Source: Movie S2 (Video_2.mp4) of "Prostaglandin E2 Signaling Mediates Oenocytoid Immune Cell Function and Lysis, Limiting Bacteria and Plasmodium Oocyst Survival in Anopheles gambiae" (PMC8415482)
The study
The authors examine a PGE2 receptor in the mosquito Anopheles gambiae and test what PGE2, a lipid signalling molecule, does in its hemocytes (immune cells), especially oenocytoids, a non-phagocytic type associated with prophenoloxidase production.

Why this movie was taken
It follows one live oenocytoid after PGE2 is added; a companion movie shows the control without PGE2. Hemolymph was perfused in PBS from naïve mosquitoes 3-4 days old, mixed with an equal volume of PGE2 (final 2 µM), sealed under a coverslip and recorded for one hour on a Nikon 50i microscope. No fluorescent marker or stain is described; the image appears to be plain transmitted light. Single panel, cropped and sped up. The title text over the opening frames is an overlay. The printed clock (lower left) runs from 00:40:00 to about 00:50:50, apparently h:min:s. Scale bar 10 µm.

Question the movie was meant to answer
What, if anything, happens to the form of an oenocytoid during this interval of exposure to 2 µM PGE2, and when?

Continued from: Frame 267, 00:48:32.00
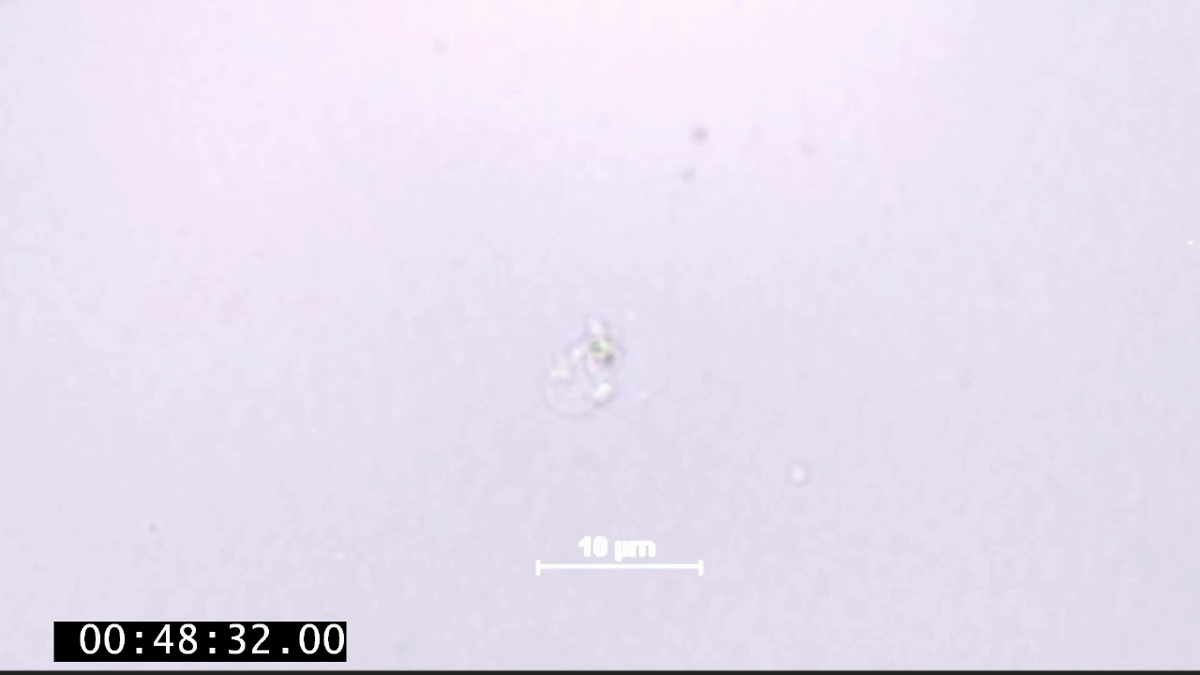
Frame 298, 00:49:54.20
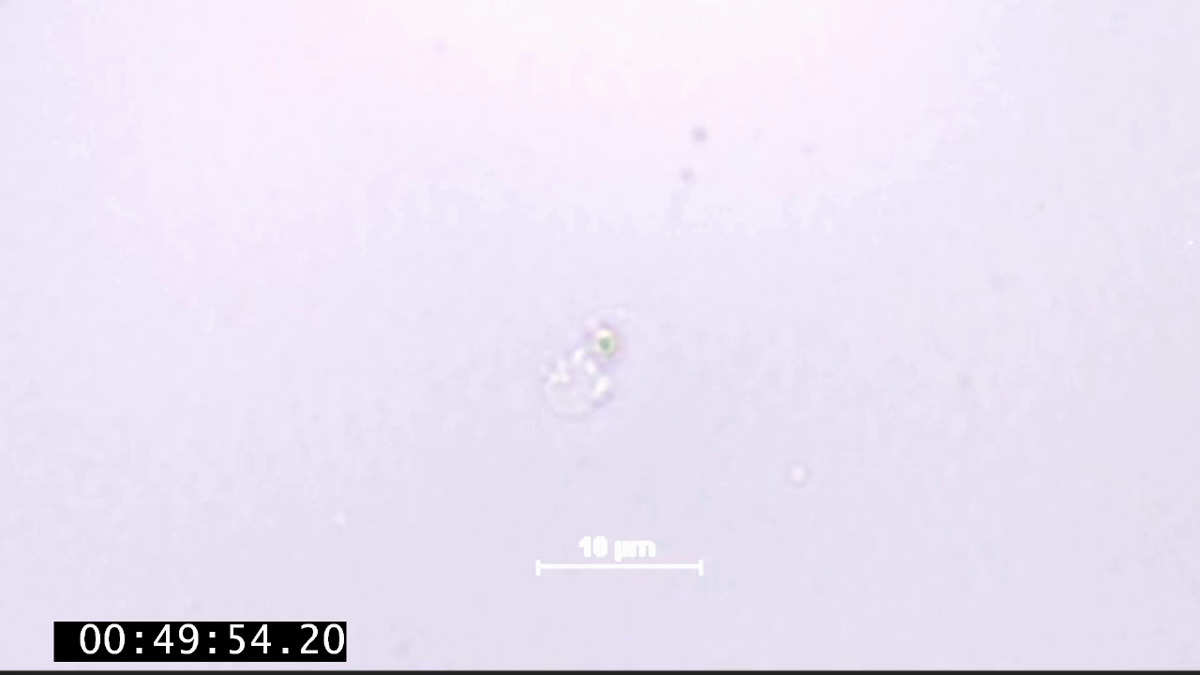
The ruptured oenocytoid's residue stays in one piece, but its contents rearrange slowly. From about 00:49:14, granules crowd the inner side of the clear bulge and its smooth space narrows, while its outer edge stays in place. The bulge is therefore neither visibly swelling nor collapsing; granules have probably moved over or into it, or its membrane has wrinkled.

In the last 13 seconds, the separate dark bodies give way to one compact dark spot with a bright rim, about 0.5 µm farther from the bulge, and the bright granule beyond them disappears from view. The settled particle looks similar, so focus alone is a weak explanation. The cluster has probably turned so that its bodies overlap, although they may have drawn together; the missing granule is not seen escaping. The dark area is no larger, so melanization is still not visible.

A faint arc remains beyond the dark spot, supporting persistence of some of the old envelope. There is no sign of the cell recovering its dense cytoplasm, nearly four minutes after rupture.

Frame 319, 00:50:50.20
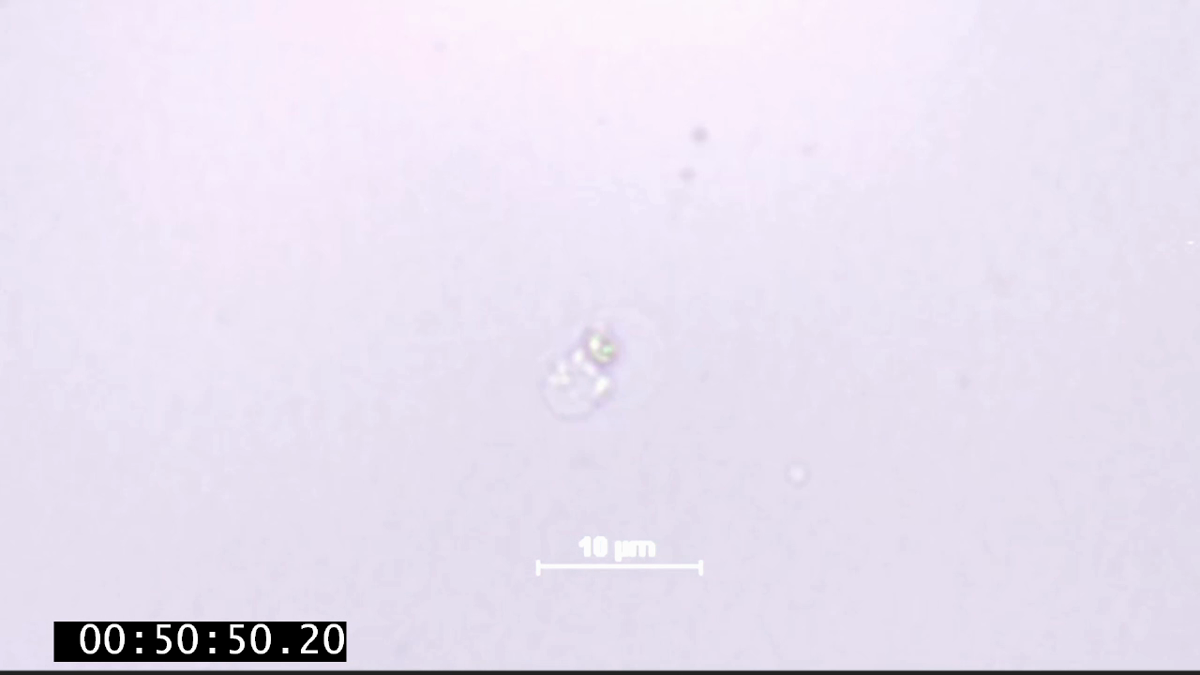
The ruptured oenocytoid persists as a ghost whose contents still move inside a thin envelope. The compact dark spot opens again: the bright granule is back beside it by 00:50:00, and by 00:50:24 the dark material shows as separate bodies, which then turn slightly relative to the granule and shift a few tenths of a micrometre back toward the bulge. The bodies had therefore overlapped rather than fused, and the missing granule had not escaped. Residual cytoskeleton or sticky, collapsed cytoplasm probably binds them, and thermal motion could turn them.

The bulge keeps its outer edge at about 4 µm across, and its clear space looks smoother, which suggests no net swelling or collapse. On the opposite side, a faint arc still curves about 3 µm beyond the dark bodies, so the second lobe of the envelope also survives; membrane remains on both sides of the granules.

Nearly five minutes after abrupt rupture, the dense cytoplasm has not recovered. The dark bodies are fainter than they were earlier and no larger, so melanization is not visible. The lysis is clear; its cause still depends on the control.

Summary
Oenocytoids are associated with prophenoloxidase, the precursor of the melanization enzyme. In other insects, such cells release it by rupturing (PMC4006879), and in a moth PGE2 acting through its receptor promotes oenocytoid lysis (PMC7912528). Neither receptor signalling nor prophenoloxidase is visible in transmitted light.

From 00:40:00 to 00:45:54 this oenocytoid stayed round, about 5.4 µm across, with an unbroken edge. From roughly 00:40:32 its refractile inclusion and granules shifted slowly, without swelling or blebbing. Between 00:45:54 and 00:46:05 the cell abruptly lost its refractile rim and dense cytoplasm, leaving a faint ghost with clumped granules. The plasma membrane probably became permeable and soluble protein escaped, while larger bodies stayed behind.

From about 00:46:21 a clear, membrane-bound bulge appeared on one side, and a fainter rounded lobe persisted on the other, so the ghost spread to nearly 8 µm. The residue turned by about 50 degrees between 00:46:40 and 00:47:12. The bulge, 3.6 to 4 µm across, eased outward until about 00:48:24 and then held, and the bound dark bodies overlapped and separated again. By 00:50:50 the cell had not recovered; the dark bodies had faded instead of darkening, and granule escape was not seen.

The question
The oenocytoid lyses. It is intact at 00:45:54, visibly paler at 00:45:57 and a ghost by 00:46:05, so the main change takes about 11 seconds. If the clock starts at PGE2 addition, this is nearly 46 minutes into exposure. The frames at 00:44:10 (intact), 00:47:12 and 00:50:50 (ghost) show the contrast, and the nearby settled particle stays sharp during the change, which argues against defocus.

The movie answers what happens to form, and when, clearly for this interval. It answers the causal question only partly. In the companion movie the PBS-treated oenocytoid stays intact from about 00:40:13 to 00:47:17, as expected if PGE2 matters, but that is one cell against one. Other companion movies are less tidy: an oenocytoid from a receptor-silenced mosquito also loses its contents in PGE2, over minutes, and one in PBS slowly pales and widens. Incomplete silencing or stress in diluted PBS under a sealed coverslip could explain these, so attribution needs counts of many cells. By the scale bar the cell is also smaller than the 8-15 µm reported for oenocytoids of this species (PMC10799387), so a marker for its identity would help.

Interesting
1. The cell loses its contents abruptly without visible swelling beforehand. In the moth, PGE2-stimulated lysis needs a sodium-potassium-chloride cotransporter (PMC7912528), which would predict ion and water entry, yet here the outline widens only as and after contents are lost. This could mean sudden opening of membrane pores or a local breach. I am confident about the timing but unsure of the mechanism. Imaging a membrane-impermeant dye together with a cytosolic dye, with osmoprotectants of graded size or the cotransporter blocked, would test it.

2. Clear, smooth lobes form on both sides of the granules after lysis, and the more distinct one moves outward, rounds up and then holds its size. It may be a partly resealed vesicle or membrane detached from its cytoskeleton. Confidence is moderate that it is membrane-bound and low that it has resealed. A membrane dye, with a fluorescent dextran added after lysis, would show whether it excludes solutes.

3. Granules and dark bodies remain bound inside the ghost while the dense cytoplasm disappears. Lysis may therefore release soluble protein selectively and retain organelles or nuclear material. Retention is well supported, but the bodies' identity is unknown. DNA, lipid and actin stains, plus prophenoloxidase immunostaining of ghosts and supernatant, would identify what stays and what leaves.

